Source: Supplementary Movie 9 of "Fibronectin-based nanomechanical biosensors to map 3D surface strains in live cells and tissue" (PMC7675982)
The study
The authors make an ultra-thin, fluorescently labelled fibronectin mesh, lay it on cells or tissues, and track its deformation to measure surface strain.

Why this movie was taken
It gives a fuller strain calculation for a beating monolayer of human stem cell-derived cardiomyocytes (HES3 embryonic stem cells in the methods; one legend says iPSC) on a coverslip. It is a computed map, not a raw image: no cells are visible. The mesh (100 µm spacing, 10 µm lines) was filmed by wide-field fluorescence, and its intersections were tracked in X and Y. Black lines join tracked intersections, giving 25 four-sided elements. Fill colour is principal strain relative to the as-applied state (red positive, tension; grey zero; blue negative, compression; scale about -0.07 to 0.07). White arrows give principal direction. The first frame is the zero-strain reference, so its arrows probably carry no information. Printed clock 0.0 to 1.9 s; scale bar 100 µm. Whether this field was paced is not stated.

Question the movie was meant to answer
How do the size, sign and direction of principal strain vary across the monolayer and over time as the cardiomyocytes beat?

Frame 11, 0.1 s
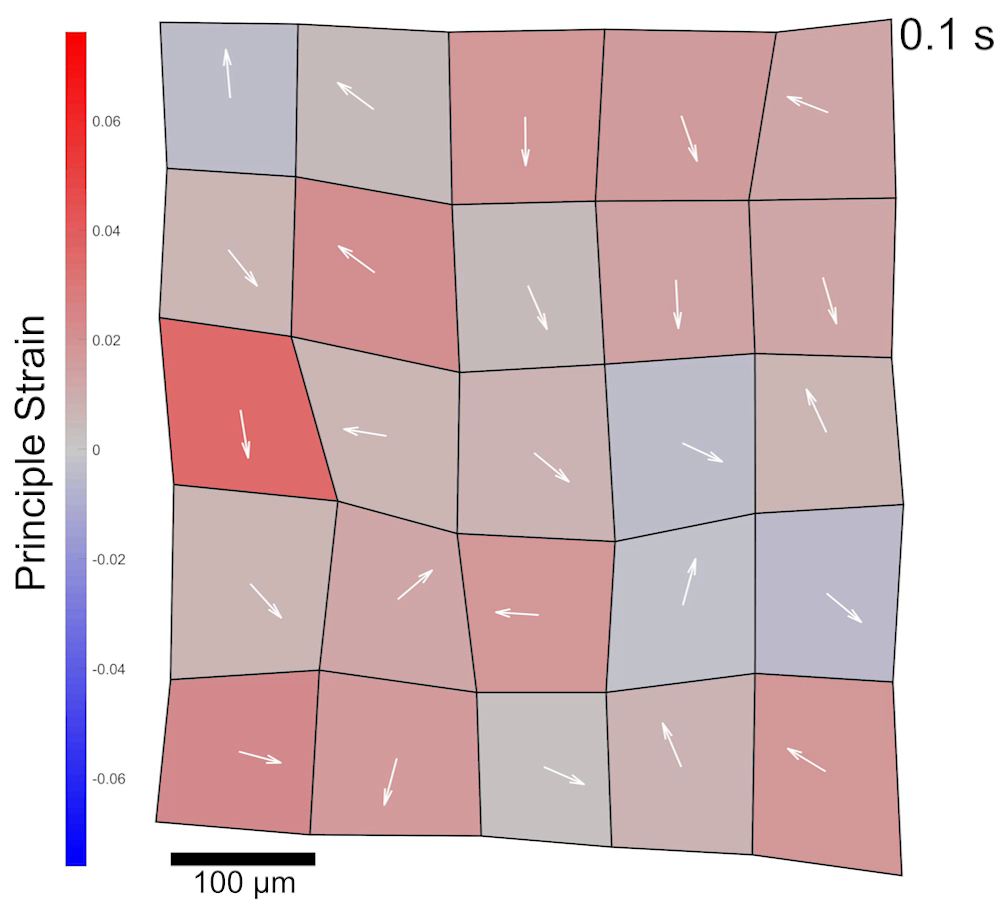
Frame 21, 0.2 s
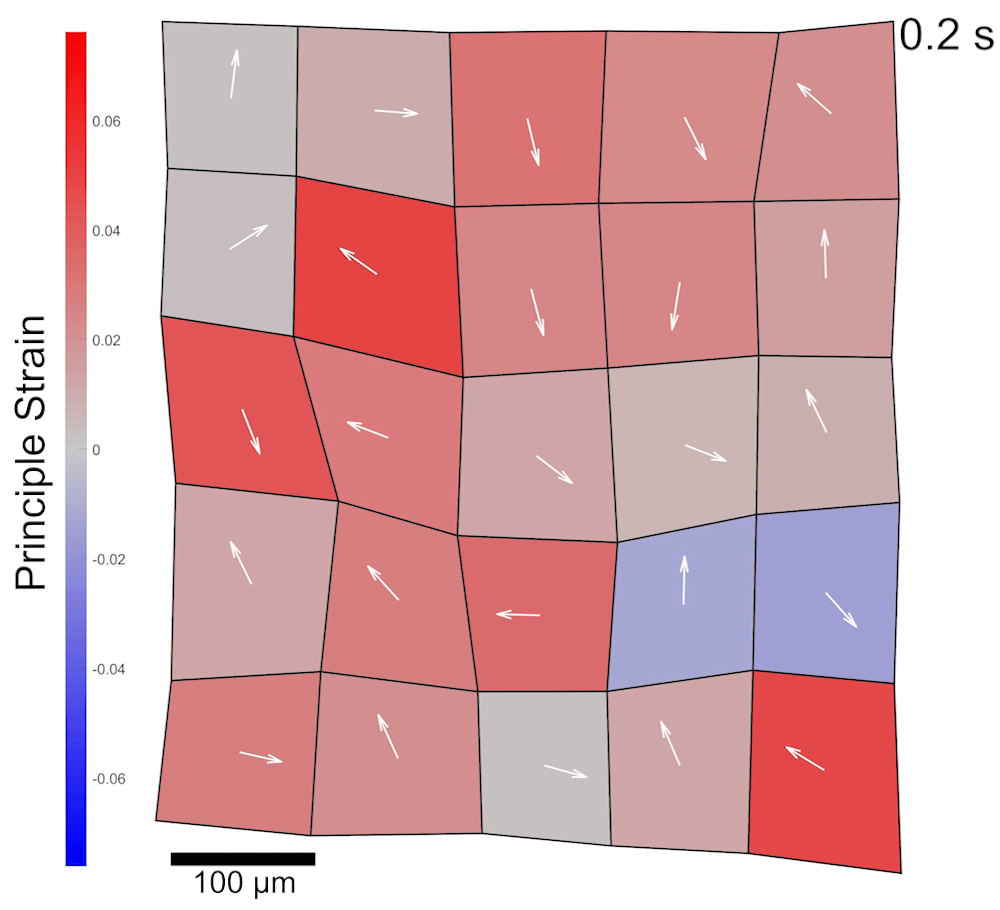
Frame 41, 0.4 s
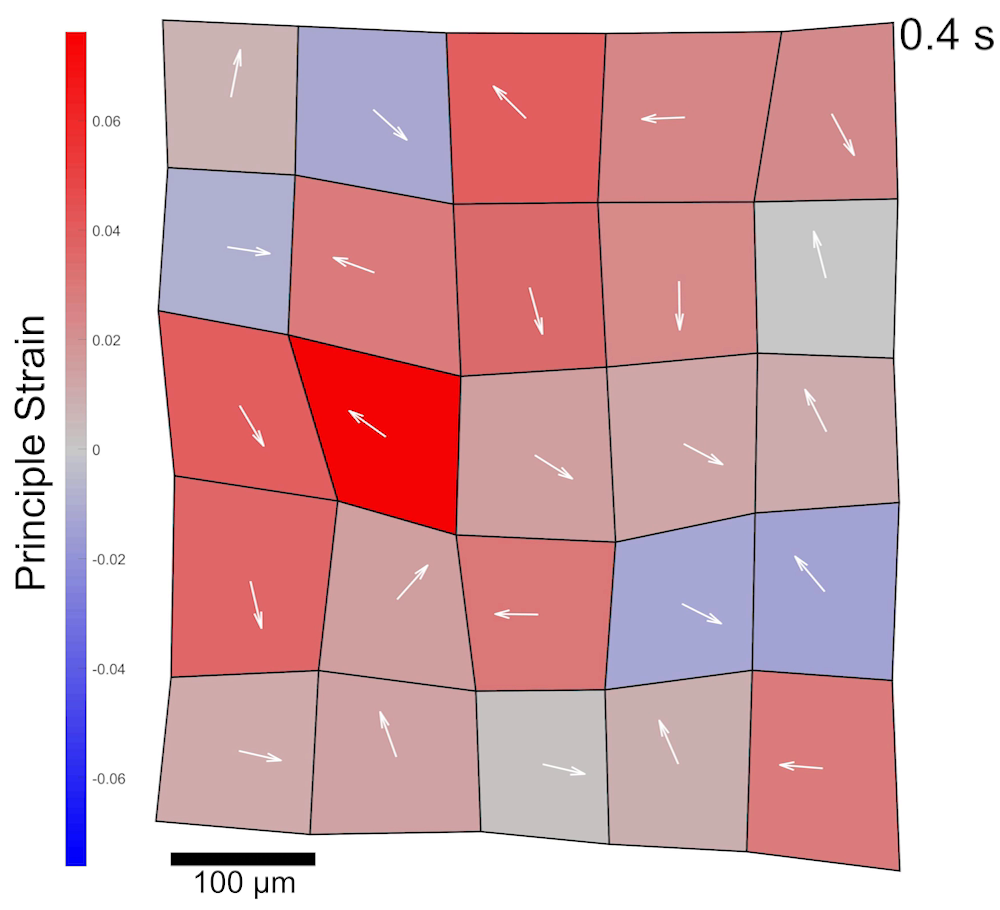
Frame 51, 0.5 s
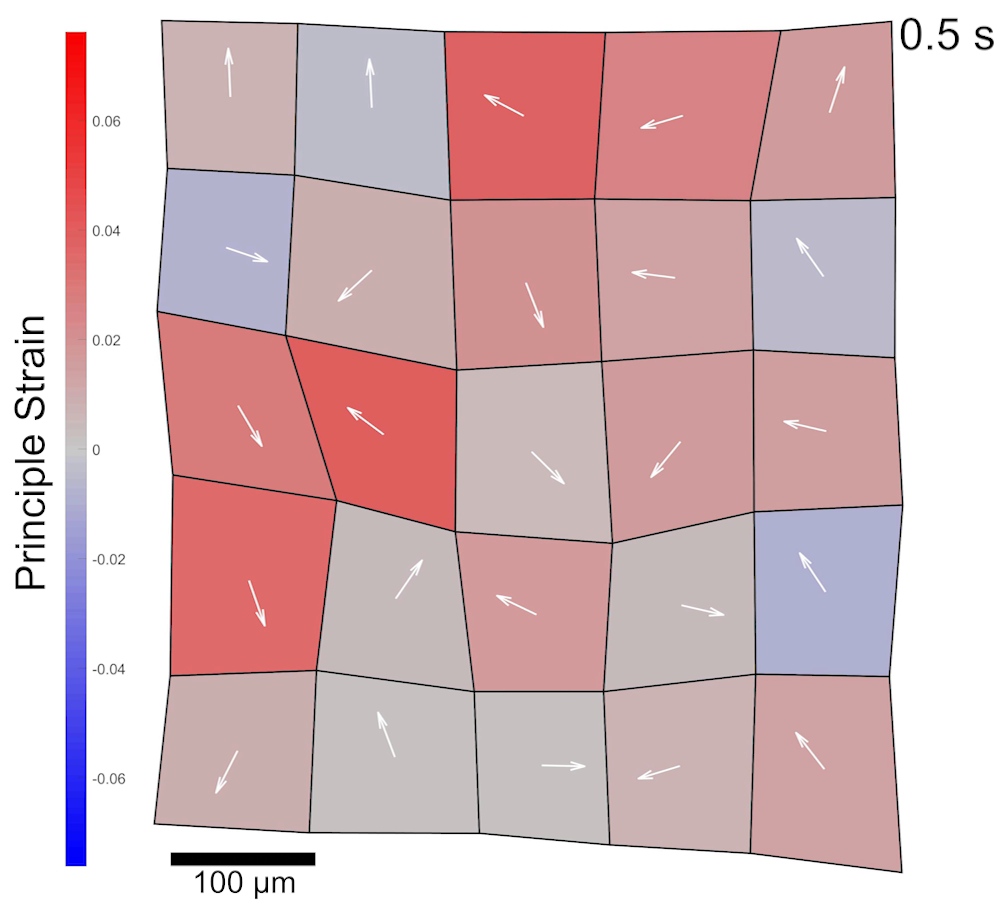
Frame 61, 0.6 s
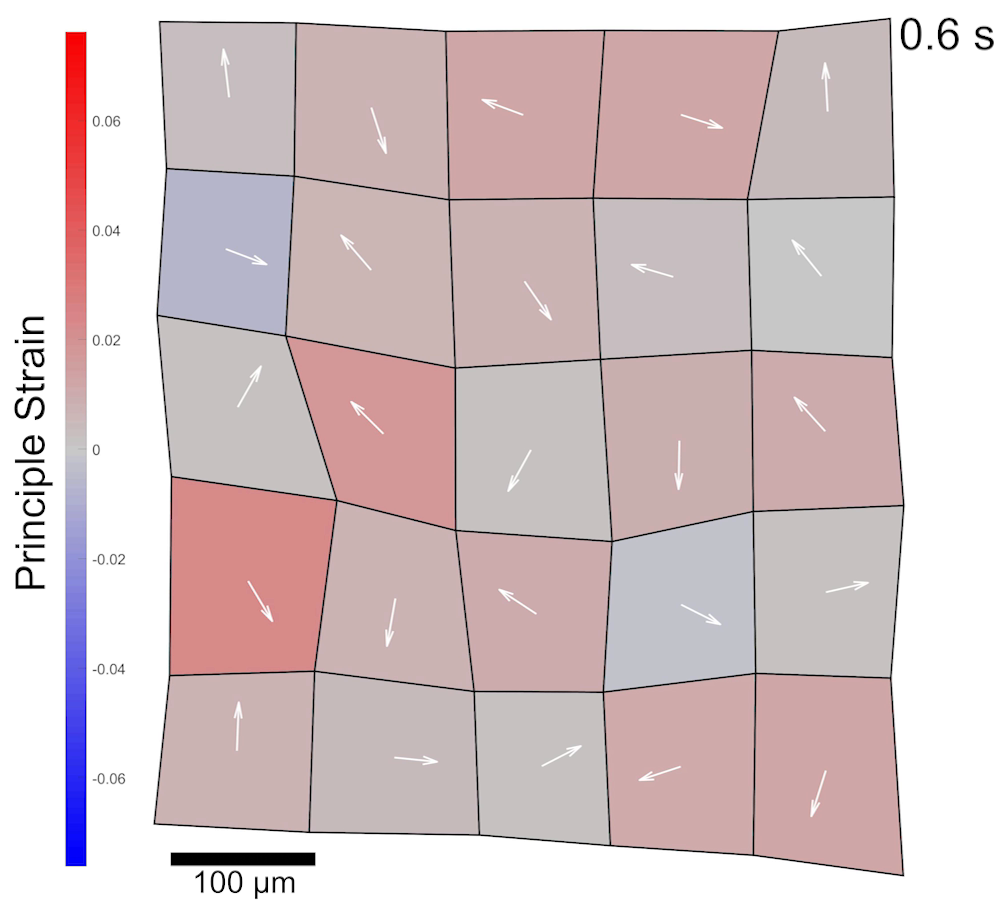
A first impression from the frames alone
The stretch axis in the top-row patches rotates by most of a right angle during every beat. In the third top-row element the axis is nearly vertical at onset (0.1, 0.8, 1.5 s), diagonal near peak (0.3, 1.0, 1.7 s) and close to crosswise late (0.6, 1.2, 1.9 s). The fourth element makes a similar turn, earlier. The displayed strain is about 0.02-0.04 for much of this, so weak-signal direction error is an unlikely cause, and the phase-sorted turn is gradual. A likely reason is that the load passes from the early right-hand and lower group, pulling along the columns, to the upper-left group, pulling along the row. These cells would then be stretched along two different axes in each beat, rather than simply stretched and released. The notes mention rotation only in passing.

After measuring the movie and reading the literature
One heart-cell patch's stretch axis turns each beat
In one beating sheet of human heart cells, one patch about 100 micrometres wide is stretched along one direction and then along another about 65 degrees away in each of 14 beats, whereas the similar turn drawn for its neighbour probably comes from a broken corner of the tracking mesh.

A sheet of beating heart cells need not simply stretch and recoil. If neighbouring regions pull at different times, a patch between them can be stretched first one way and then another. The first reader proposed this for two top-row patches of a computed strain map. It holds for one and probably fails for the other. The large turn did not repeat in either of two other fields, and its cause is untested.

The map had to be decoded first. It contains only 20 time points. Its colour follows the larger strain at each element's top-left corner, not the whole element. Many arrows are wrong: 163 of 376 are near mirror images of that corner's axis, in the pattern expected if a row rather than a column of the eigenvector matrix was drawn (322 of 337 predicted; the script was not read). Directions should not be read from the arrows alone.

Recomputed from all four corners, the third patch still turns, from about 95 to 165 degrees in three beats, whichever resting frame is the reference. Movie 4 is the raw recording of the same field. Its mesh shows a turn of 62-82 degrees in 14 of 14 beats, well above noise. The cells' own texture, tracked without the mesh, gives the same phase-averaged turn, while a central control keeps one axis. Vertical strain goes from stretch to shortening as horizontal strain does the reverse.

The fourth patch also turns in the mesh, but its upper-right corner is a severed thread beside a dark gap. The texture inside it stays at 110-116 degrees while strain is strong. That window does not cover the broken corner, so the artefact is the best reading rather than proved.

Why does the third patch turn? Calcium rises first in the core and lower right and roughly 100 ms later at upper left, with the patch in between. Sequential pulling is thus plausible. But area changes do not follow the calcium order: two late-calcium elements deform early, one late-calcium element barely turns, and the correlation of turn with delay is weak and included the doubtful fourth patch. Uneven force, contraction duration or adhesion could do the same. Frame rate, defocus and mismatched channel periods prevent a firm test.

The paper plots the strain components of every element (Supplementary Fig. 7) but, in the passages read, describes no turning axis and calls the areas synchronous. Multiphasic contraction, with cells stretched by neighbours on rigid dishes, is known (PMC9299844). What remains is a well-measured turn in one patch of one culture. The misdrawn arrows are the more practical finding.

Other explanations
1. Corner choice (the stated refuter). The map does show one corner, but the third element's whole tensor still turns: rejected there (<3%).
2. Arrow-drawing error. Widespread (163 of 376), but 1 of 19 time points in the third element: rejected there; it corrupts the fourth element's late arrows.
3. Weak signal or reference error. Rejected for the third element: strain difference 0.019-0.033 against noise 0.001-0.002, and other reference times keep the turn. It does affect the ends of the sequence and the fourth element.
4. Mesh slip or a broken thread. Rejected for the third element by cell texture, favoured for the fourth; not tested in the remaining elements.
5. Out-of-plane motion or defocus in the top row. Would have to produce opposite-sign, phase-shifted Exx and Eyy in both mesh and cells: about 8%, not excluded.
6. Local differences in force, contraction duration or adhesion, rather than calcium delay: about 42% as the main cause; the mismatch of area timing and calcium order favours it or a mixture.

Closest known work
PMC9299844 (opened in part), the nearest: stem cell-derived heart-cell monolayers on rigid glass or plastic contract in several phases that vary across the sheet despite identical action potentials; in its model stronger cells shorten while weaker neighbours are stretched. Same: rigid substrate, uneven timing, stretching by neighbours. Left as new here: the measured turn of the principal axis within each beat, in one patch.
PMC6895104 (opened in part): image-correlation strain in beating cardiomyocytes; strain maps at maximum displacement and principal strain size over time; no axis angle over time in the passages read.
PMC7511828 (opened in part): motion vectors in a cell sheet; contraction starts at several sites, relaxation from a geometric centre; velocity vectors, not a strain axis.
PMC6004416 (abstract only): principal angle of contraction in cardiac microthreads; no within-beat turn in the abstract.
Searches for a principal axis that changes within a beat gave no direct match; four open-access searches cannot show that none exists.

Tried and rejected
Tested 60 combinations of reference, sample point, shear convention, sign and eigenvalue choice for what the map displays. A flip of all arrows was rejected because about half are mirrored. Calcium timing on the mesh period fitted worse (R2 about 0.76) and was redone. In the raw mesh, 4 of the 22 elements scored over 14 beats turn 60 degrees or more: top row 3 (65), row 2 element 4 (-71, opposite sense), row 3 element 1 (70) and row 4 element 1 (79). So the turn is not special to the top row, but only the first was checked with cell texture, and the two left-edge elements share a corner region with severed threads, so they may be mesh artefacts too.

